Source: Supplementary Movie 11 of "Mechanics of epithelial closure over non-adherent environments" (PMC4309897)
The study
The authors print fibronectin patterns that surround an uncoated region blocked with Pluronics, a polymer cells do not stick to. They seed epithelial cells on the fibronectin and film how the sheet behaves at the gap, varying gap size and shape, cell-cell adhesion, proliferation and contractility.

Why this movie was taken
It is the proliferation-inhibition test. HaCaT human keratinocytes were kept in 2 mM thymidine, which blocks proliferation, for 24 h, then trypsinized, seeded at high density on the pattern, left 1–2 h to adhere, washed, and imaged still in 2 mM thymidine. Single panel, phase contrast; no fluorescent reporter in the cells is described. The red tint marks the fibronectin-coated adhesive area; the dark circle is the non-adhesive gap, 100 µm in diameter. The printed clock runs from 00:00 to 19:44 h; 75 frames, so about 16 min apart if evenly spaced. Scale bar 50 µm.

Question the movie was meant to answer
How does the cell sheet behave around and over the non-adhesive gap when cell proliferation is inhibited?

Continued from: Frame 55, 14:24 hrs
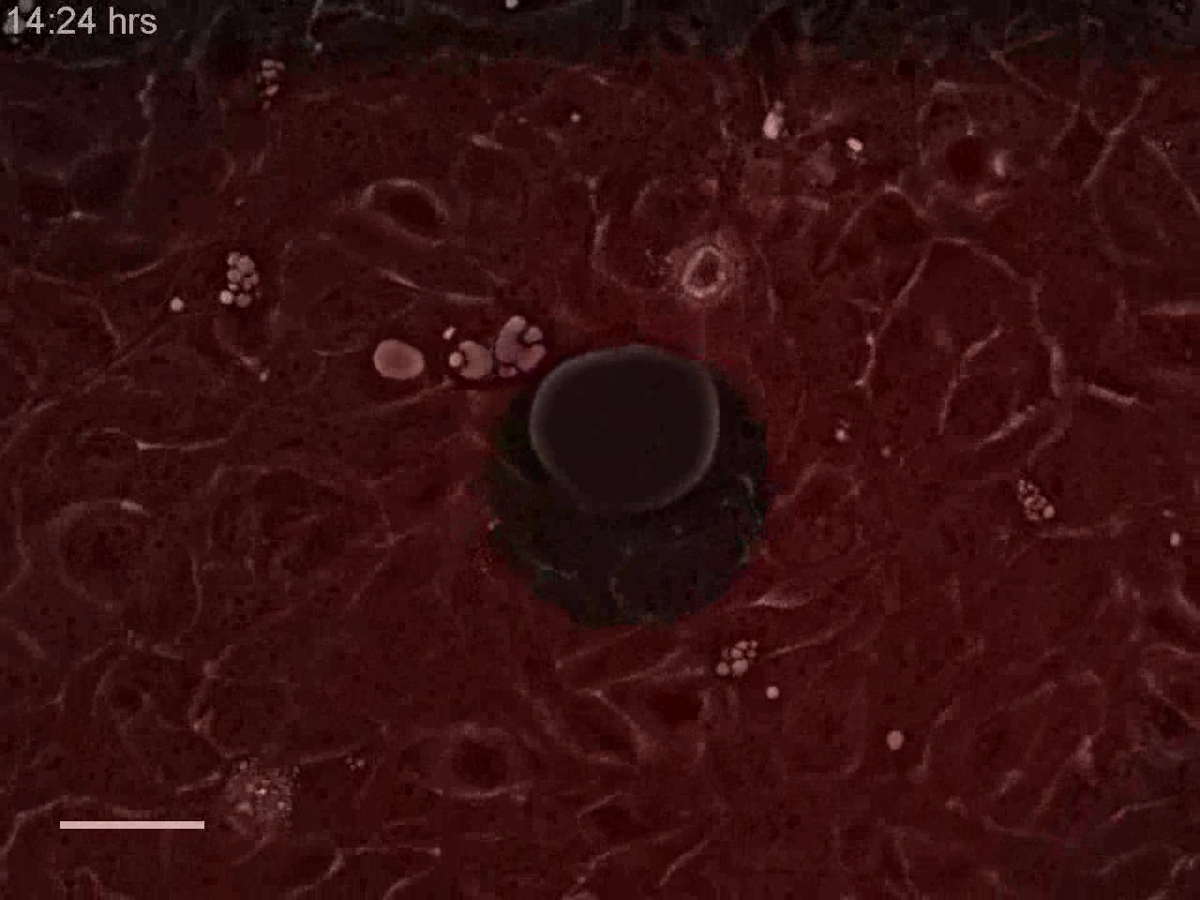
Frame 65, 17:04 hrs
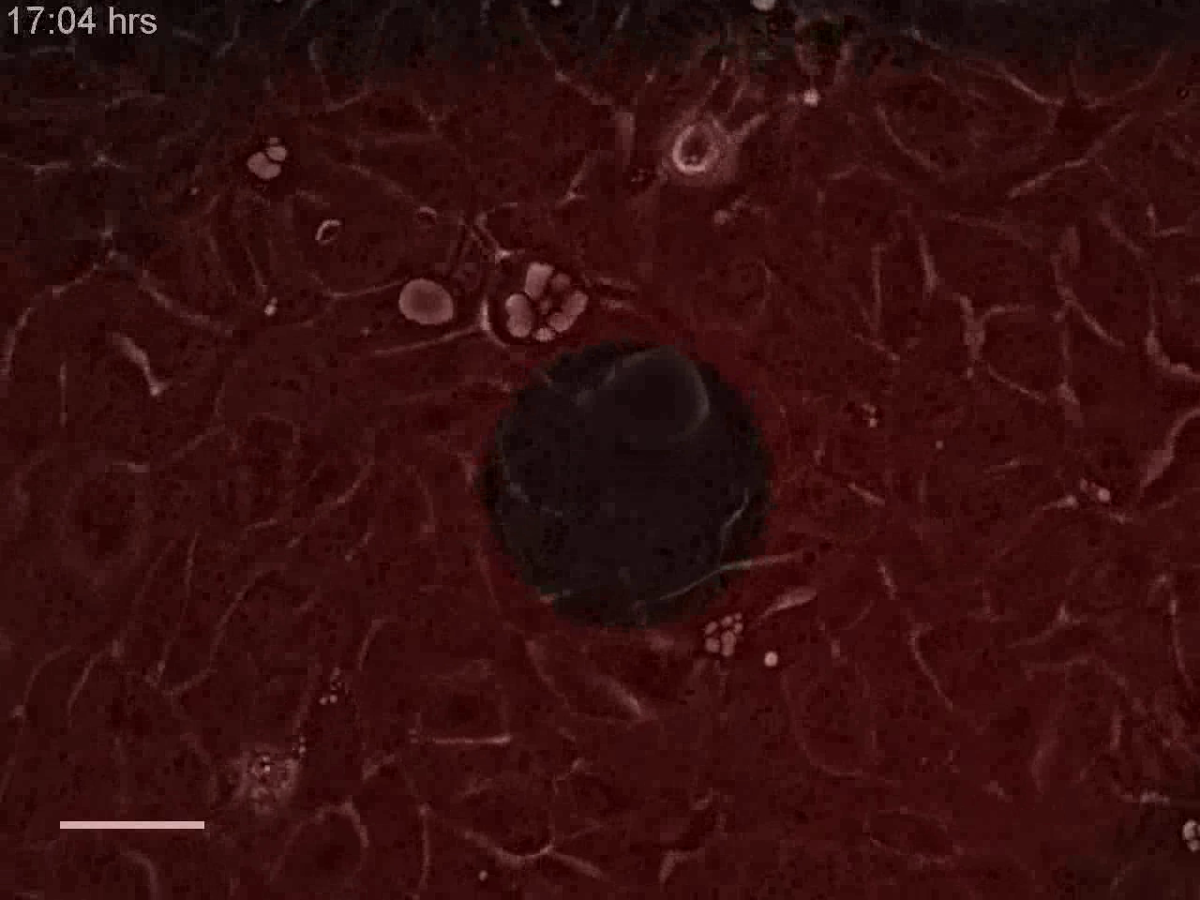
The keratinocytes have nearly roofed over the gap: the opening falls from just under 40% to roughly an eighth of its area, slowly until 16:32 and then fast. A shorter rim to shorten and less area to fill could explain the late speed. Cell borders now cross the non-adhesive surface, so the cover is a coupled, multicellular sheet. From 16:16 to 16:32 the edge forms a corner where a border meets it on the left, as expected if a junction pulls there.

Closure stays lopsided, with the last opening against the upper rim. Compact bodies above the gap travel about 20–40 µm away from it, least for those beside the rim, whereas those just below move about 10 µm toward it. If cells carry them, supply comes from below while the sheet above recedes.

Division also reaches the margin. A cell at the right rim rounds by 14:56, and by 15:44 two dark bodies lie either side of a bright border before flattening; a large cell far to the upper left rounds and splits at about 15:28. Closure is therefore not division-free, although two divisions add little area.

The ring above the gap travels without closing, so a dying or rounded cell is likelier than a tear.

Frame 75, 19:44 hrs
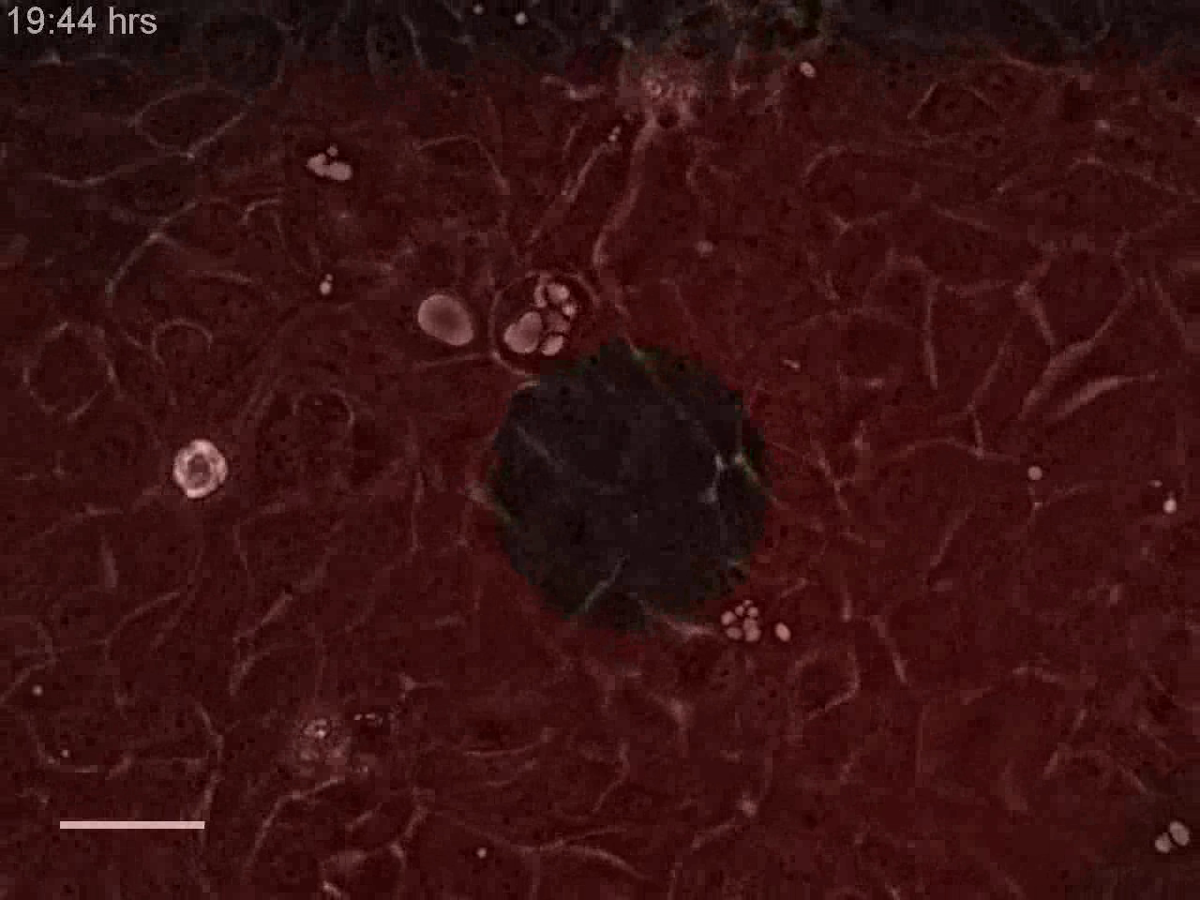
The keratinocytes finish closing the gap and hold it shut as a suspended, multicellular sheet. The last opening shrinks against the upper rim through 17:52 and is gone by 18:24, as line tension at a shortening rim would produce. Cell borders then cross the gap and rearrange through 19:44 without a visible hole, so junctions and surrounding anchorage appear sufficient to support the cover.

The two large bodies just above the gap stop receding and drift back by roughly 5–10 µm, while the ring farther above keeps moving away, suggesting that the carrying flow weakens or turns near the gap but not everywhere.

Several cells divide as the gap closes or soon after. Below right of the gap, a cell rounds by 18:24, is two by 19:12 and then flattens. Above left, a broad cell draws in its outline by 18:24 and is two dark bodies parted by a bright border at 18:56; a cell to the right of the gap appears to split at the same time, and a bright-edged pair at the lower edge of the field at 18:24 is probably another. The thymidine block therefore leaks visibly. The cell left of the gap that has rounded by 19:44 could be mitotic or being shed.

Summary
HaCaT keratinocytes grip fibronectin, spread and couple through junctions. Cells over the gap must hang from neighbours, so covering it depends on an anchored surrounding sheet. At 00:00 many cells are still round; over the next hours they flatten and fill the sheet. Overhangs about 10–16 µm deep form by 01:04, and most of the margin is smooth by 04:00. A taut strand crosses the gap from about 04:32 and is lost by about 08:30, bringing little net closure. The lower edge then advances over non-adhesive ground, cutting the opening to about 70% of the gap by 09:04. It slips back to about 80% by 10:08, with a brief slit at the lower rim, then the opening falls to under 40% by 14:24 and roughly an eighth by 17:04, as the surrounding sheet flows from below. It closes against the upper rim between 17:52 and 18:24, and stays covered through 19:44. Line tension at the free edge, plus cells yielding or crawling in from behind, would explain the smooth, shrinking, late-accelerating opening. Neither an actin cable nor force is visible.

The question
With thymidine present, the sheet still closes the 100 µm gap as a suspended, multicellular cover. The movie shows this outcome clearly: 03:12 and 09:04 show the smooth overhanging edge, 14:24 and 17:04 the shrinking opening, 18:24 closure, and 19:44 borders crossing the gap without a visible hole. It answers only partly whether division is dispensable. At least four cells divide before closure (two by 09:20, one far away at about 15:28 and one at the right rim by 15:44), two more probably do (about 09:00 and 13:36), and several divide from 18:24 onward. The early advance shows no clear division, and so few new cells can supply only a little of the cover, but zero is not shown. An untreated HaCaT movie from the same study is also nearly closed, from one side, at 16:36, so no large slowing is obvious, but one movie of each cannot measure a difference.

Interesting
Closure is lopsided. Bodies above the gap travel about 20–40 µm away from it between 14:24 and 17:04 while the lower margin advances, so a wider sheet flow may feed the cover. I am fairly confident of the motion, less of its role. Velocity mapping of labelled nuclei across many gaps, or ablating cells below the gap, would test it.

The taut strand shifts from about 26 to 12 µm from the gap's centre between 04:32 and 07:12, mostly in the first hour, although shortening alone should pull it toward the nearer rim. Its moving ends are probably carried by margin cells. The drift is clear, the cause a guess; LifeAct imaging and laser-cutting the strand would show its tension and anchorage.

The margin is not a one-way ratchet: it loses about a tenth of the gap's area between 09:04 and 10:08, just before a rim cell rounds and a slit opens beside it (10:24–10:56). Contracting or rounding rim cells may cost the suspended sheet its support. I am confident of the retreat, unsure of the link. Imaging labelled nuclei and E-cadherin at the rim, with a complete cell-cycle block for comparison, would test it.

